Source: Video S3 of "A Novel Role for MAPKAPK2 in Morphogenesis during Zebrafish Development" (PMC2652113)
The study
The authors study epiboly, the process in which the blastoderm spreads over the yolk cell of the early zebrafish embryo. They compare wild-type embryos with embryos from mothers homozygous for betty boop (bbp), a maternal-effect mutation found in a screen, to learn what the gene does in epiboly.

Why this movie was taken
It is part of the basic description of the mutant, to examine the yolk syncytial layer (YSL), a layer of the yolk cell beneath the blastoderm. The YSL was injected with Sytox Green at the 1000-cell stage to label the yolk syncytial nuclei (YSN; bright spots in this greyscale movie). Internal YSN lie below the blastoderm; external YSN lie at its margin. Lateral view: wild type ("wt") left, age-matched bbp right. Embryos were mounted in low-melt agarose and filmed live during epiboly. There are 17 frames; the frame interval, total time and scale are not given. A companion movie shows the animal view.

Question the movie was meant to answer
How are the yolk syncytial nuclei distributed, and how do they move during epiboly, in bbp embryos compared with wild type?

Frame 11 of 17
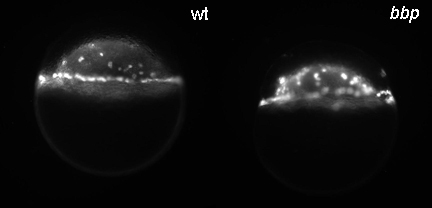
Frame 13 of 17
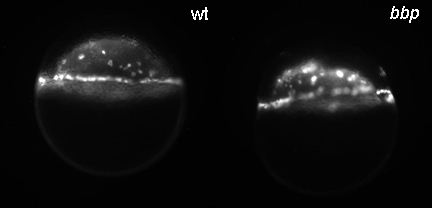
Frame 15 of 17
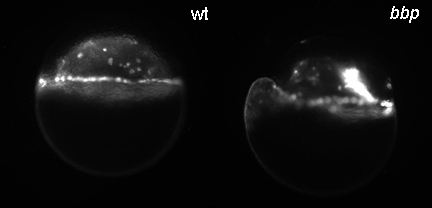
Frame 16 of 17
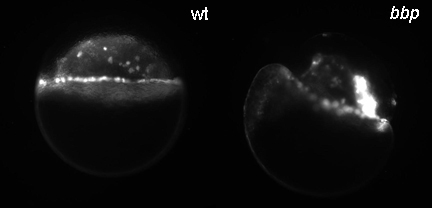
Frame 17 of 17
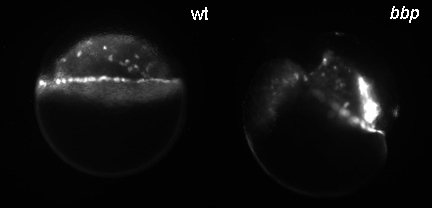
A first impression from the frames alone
Internal YSL collapse begins before the lasting marginal constriction. Seen: the margin on this flank steps inward (frames 11-12), returns outward (frame 13) and is about flush or slightly bulging at frame 14, when the internal nuclei are already massed at the top. Only by frame 15 is that margin pulled far inward with a yolk lobe outside it. Inference: the large internal rearrangement is not simply the result of the final constriction. The first indentation may trigger a release or contraction in the internal YSL, and the later constriction may be a second event or a consequence of lost dome support. This order separates models that an end-point image cannot.

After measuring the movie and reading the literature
Yolk nuclei sweep away before the final squeeze
In two filmed betty boop mutant zebrafish embryos, one side of the embryo's edge briefly pulls in, and as that side relaxes the nuclei under the cells sweep away from it before the yolk finally bulges out; the paper already reports most of this, and what causes the sweep was not tested.

In betty boop (bbp) embryos the blastoderm margin constricts near 50% epiboly and the yolk bursts. The first reader proposed that internal yolk syncytial nuclei (I-YSN) collapse before the lasting constriction. What causes the collapse cannot be tested here: no force, actin or calcium signal was imaged with the nuclei, sampling is about 5 minutes, and each view has one embryo.

The order on the visible flank is real. In the lateral movie the left margin is steady to frame 10, steps inward 4-6 pixels (6-8% of yolk radius) at 11-12, mostly returns at 13 and is flush or slightly bulging at 14; at 15 it is far inside a yolk lobe. The opposite margin, lower rim and wild type move 0-1 pixel over frames 11-13, so this is not drift. The left third's share of dome signal is normal through frame 12 (0.29), then 0.11 at 13 and 0.02 at 14. The sweep gathers pace as this flank relaxes, though dome shifts of 1-3 pixels accompany the indentation.

The animal view gives a mixed repeat. Its lower-left margin pulls in at frame 16 and rebounds at 17-18, and the I-YSN leave that flank at 17-19. At 18 the outline area is only 3% below frame 15 and its perimeter is unchanged. But the 135-180 degree sector stays pulled in from frame 16, and the far side moves in at 18. So near-flank recoil with a sweep is seen in 2 of 2 labelled embryos, but a relaxed margin on all that is visible in only 1 of 2. A persisting constriction elsewhere is not excluded.

Unlabelled Video S1 has the same margin sequence: notch at 47-48, recovery at 49-51, failure at 52. It also has earlier notches without failure, so a notch is not sufficient. One DN-p38 embryo in S6 showed no clear recovery.

The source paper already says that the I-YSN withdrew from the site of a strong shimmy, following it and coincident with onset of marginal constriction, and judges this secondary. Fig 3U prints massed nuclei beside a flush margin and 3V the lobe. The indentation peak is not shown and the margin is not measured. Premature ring contraction after calcium release in the yolk syncytial layer is known from nrz knockdown. Searches found no report of this exact order. I score it as in the source paper, with one modest timing detail left, and an independent internal collapse as unproven.

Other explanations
1. The paper's view: strong shimmy plus onset of marginal constriction move the I-YSN secondarily, ~50%. For: indentation precedes the sweep in 2 of 2; an S2 sector stays in throughout. Against a strict form: the visible main-movie flank is flush at frame 14 with the sweep far advanced.
2. Independent contraction centre in the far I-YSL, ~20%. For: tight far-side clump and trailing streaks in S2 frames 18-19. Against: no force or actin marker; near-flank release predicts the same direction.
3. Constriction persisting outside the visible flank in the main movie, ~30% (overlaps 1). For: not testable in a single lateral view, and S2 shows a persisting inward sector. Against: S2 total area is only 3% down and perimeter normal at frame 18, but in a different view and by threshold.
4. Drift, focus or projection, <5%. Against: fixed right margin, rim and WT; two views; dome signal conserved to frame 14.
5. The first indentation is an ordinary shimmy with no causal role, ~25% (overlaps). For: S1 notches at frames 2-4 (7.6-8.9 px), 12 (7.0) and 26 (7.0) are not followed by failure, so a notch is not sufficient.

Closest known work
Nearest, opened: PMC2652113 (source): same embryo, same shimmy then I-YSN withdrawal, E-YSN in place until burst; it calls the collapse coincident with constriction and secondary. What is left as new is only the timing detail that the visible flank is relaxing when the sweep starts.
PMC4632309 (opened at passages): nrz knockdown causes YSL calcium release and premature actin-myosin ring contraction; same type of failure, no I-YSN in the passages read.
PMC12912265 and PMC8585776 (opened at passages): yolk-cell actomyosin and membrane turnover; no I-YSN collapse in the passages read.
PMC7058935 and PMC2783034: abstracts only, not opened; disturbed YSN distribution or blastoderm disconnected from YSN, not a rapid sweep. No hit reported this order; coverage limited to openly licensed titles and abstracts.

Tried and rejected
S2 nuclear-peak hull and rms spread: noisy after frame 18; hull area dips at 16 and only partly recovers (11,710; 10,955; 11,457; 11,415 at 15-18), agreeing with the mixed outline result. S2 outline at threshold 35: unusable from frame 19; at 18 area is 4% below 15. Dome template tracking fails after frame 13 (correlation 0.37-0.79 at 13-15). S5: sampled frames show no final constriction, so calcium could not be timed. S6: too coarse for a count; 1 embryo viewed, no clear recovery. Numerical match of Fig 3 to frames: figure files not on disk.

